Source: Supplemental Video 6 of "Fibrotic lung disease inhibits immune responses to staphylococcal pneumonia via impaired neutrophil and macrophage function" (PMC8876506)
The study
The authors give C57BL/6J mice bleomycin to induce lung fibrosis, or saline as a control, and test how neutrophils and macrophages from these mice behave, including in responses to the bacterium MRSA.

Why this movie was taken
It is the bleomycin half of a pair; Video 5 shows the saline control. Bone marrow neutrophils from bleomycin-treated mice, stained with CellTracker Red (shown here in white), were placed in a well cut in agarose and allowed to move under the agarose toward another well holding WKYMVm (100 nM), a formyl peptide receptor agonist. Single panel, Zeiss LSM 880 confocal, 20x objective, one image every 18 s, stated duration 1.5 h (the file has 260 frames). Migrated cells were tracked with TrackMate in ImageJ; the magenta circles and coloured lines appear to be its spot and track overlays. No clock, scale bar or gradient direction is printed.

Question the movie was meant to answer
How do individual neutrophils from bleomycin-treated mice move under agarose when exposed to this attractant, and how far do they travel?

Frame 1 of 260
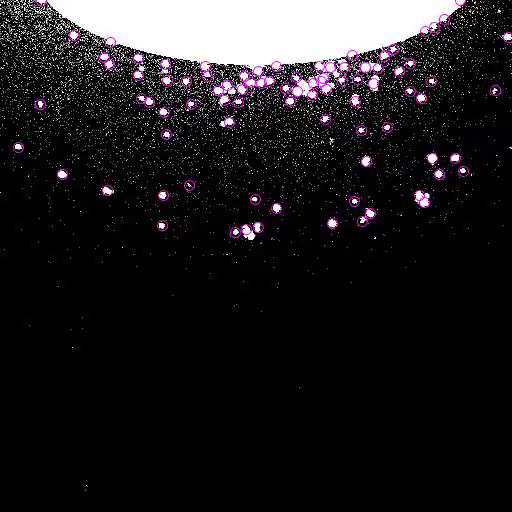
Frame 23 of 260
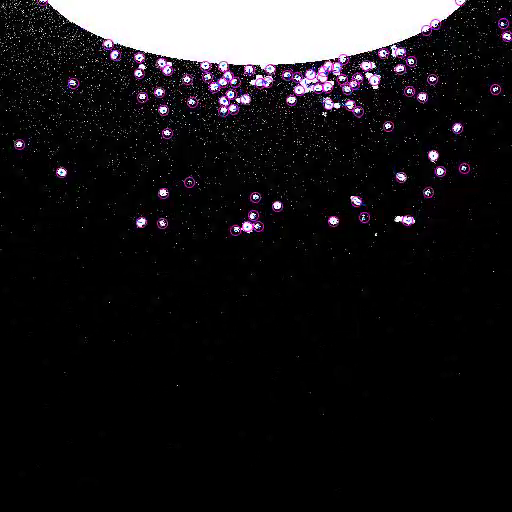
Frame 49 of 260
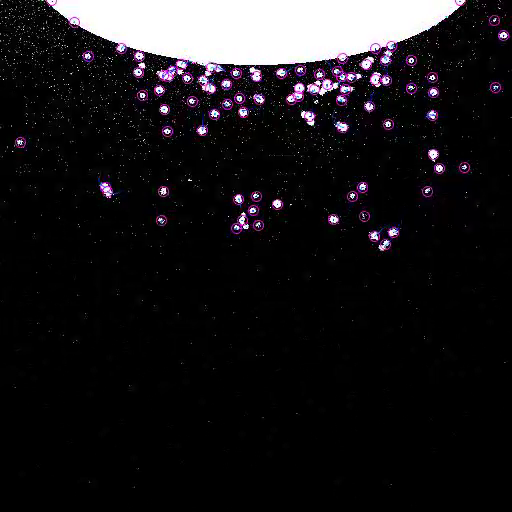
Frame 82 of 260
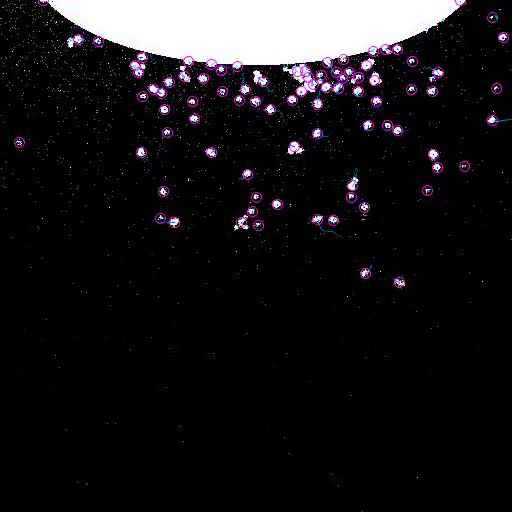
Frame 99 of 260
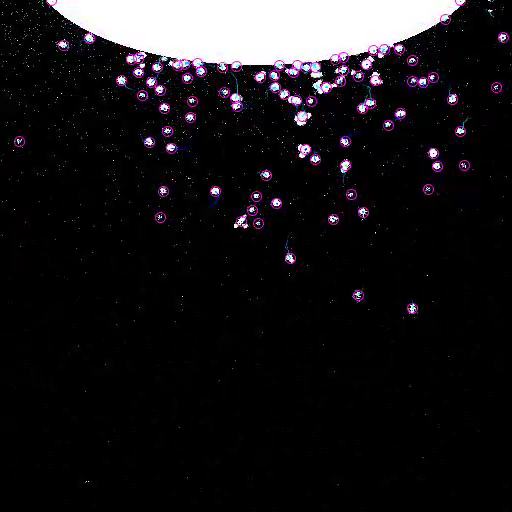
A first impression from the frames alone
The outer starting cells form a band concentric with the well, across a sparse annulus. Seen: in frame 1 most outer cells, including nearly all the cells that never move, lie at a similar distance from the curved rim (roughly 11-16 apparent cell diameters, by eye). Only a few cells occupy the annulus between this band and the rim crowd. My notes treated these cells as a sparse scatter. Inference: independent migration should give a distribution that falls off from the rim, whereas a ring suggests one event, such as loading fluid lifting the gel edge and carrying cells under it to a common limit. The many still cells in the band fit passive deposition. A synchronous early wave could also make a band, but it would not explain so many cells that never move. If the band is deposited, outer starting cells should not be counted as migrated.

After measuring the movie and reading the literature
Some neutrophils start already far from the well
In one recording, twenty neutrophils already lie in a loose arc well away from the loading well when filming starts, with only two cells in the gap before it, so some cells scored as having travelled may have got there before filming, by a route nobody recorded.

The cause of this pattern cannot be tested here: loading was not filmed, the well is painted over, and there are no beads, fixed cells or replicate fields. What can be checked is whether the pattern exists, and it partly does. As filming starts, 20 neutrophils lie 120 to 170 pixels from the painted disc, roughly 12 to 17 cell diameters, against two cells between 85 and 120 pixels. Frames 1, 2 and 5 agree. A simple falling distribution fits poorly (p = 0.005), but counting clumps once makes this borderline (p = 0.05 to 0.07). The group is arched but curves more tightly than a parallel to the disc, and the disc is a drawn ellipse, so 'concentric' is too strong. The haze declines smoothly, so the arc is not glare.

The claim that nearly all never-moving cells are in the arc fails. At frame 60, starting positions are still occupied for 20 of 30 rim cells, 12 of 17 inner cells and 15 of 22 outer cells. Immobility does not mark out the arc. Nor are the outer cells all passive: both gap cells leave at once, and the three cells leading at frame 48 are two from the arc and one from the gap.

What favours displacement at loading is that migration filmed in this movie makes no ring: cells fill outward from the rim, the gap fills, the arc thins. Video 5, from saline mice, also opens with five outlying cells, two of them holding place to frame 120, but no ring. The other four movies are blinded by glare at the start, so the band repeats in 0 of 5. I put displacement at 50%, unrecorded early departure at 33%, chance at 15%. The loading-to-imaging interval is not given, and at the published speed cells could have crawled this far in minutes to tens of minutes (inference).

The practical point is modest. The first leaders, 3 of 3, already stood outside the rim crowd at frame 1, so distance from the well can include ground covered before filming. Origins of the other far cells are unsettled. The 50 um threshold should remove cells that stay put; hand counts have no stated filter. Neither the text, Figure 6 nor the supplement passages describe the starting distribution. The nearest paper opened, PMC5460230, counts entries near the edge but reports no such arc. This is most likely a loading artefact in one field, unproven.

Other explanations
1. Early leavers (about 33%). Cells crawled out before frame 1 and many then stopped or died. For: loading-to-imaging interval not stated; at the tabulated 14 um/min the distance needs minutes to tens of minutes (inference; no scale bar here); the two gap cells and at least two band cells crawl. Against: no second ring forms in 260 frames; many band cells never move, though nor do many near the rim. Not excluded.
2. Chance clustering in one field (about 15%). For: one field, 20 band cells, several in clumps; p 0.05-0.07 with 20 px merging. Against: p 0.005-0.013 otherwise.
3. Display artefact (about 2%). The disc is painted, so true rim distance is unknown, but the outer cells are discrete, persist and partly move, and the haze has no ring.

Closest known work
Nearest opened: PMC5460230 (passages), neutrophil under-agarose/haptotaxis time-lapse. Same: assay type, and it counts only tracks starting within 100 um of the well edge for penetration rate; it also reports cells accumulating and arresting on surface-bound peptide. Differs: no starting ring, no loading displacement. Left as new: only that one published movie starts with an outer arc; the cause is not new knowledge.
PMC5361430 (passages): endpoint counts and distances; no starting distribution.
PMC8033042 (passages): time-lapse, warns that endpoint counts confuse chemokinesis with chemotaxis; not loading.
PMC12597877 (passages): assay simulation; no leak passage returned.
PMC7066204 (abstract only): self-generated gradients; a lead for a wave, not tested.

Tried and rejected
First detector picked up haze speckle (389 peaks), replaced by a stricter one. Linking broke on clumps and on a 5 px drift, replaced by drift-corrected occupancy. A haze ring in a check vanished once cells were masked. Origins of all far cells at frame 260 could not be settled: back-traces and a second tracker disagree or break in contacts, and tracks suggest some far cells began inside the gap (192,138 at 81 px). My earlier statement that a clump of three in the arc leads the front was wrong: a check shows two from the arc and one from the gap. Searches for cells displaced under agarose at loading found no report, which is weak evidence of absence.

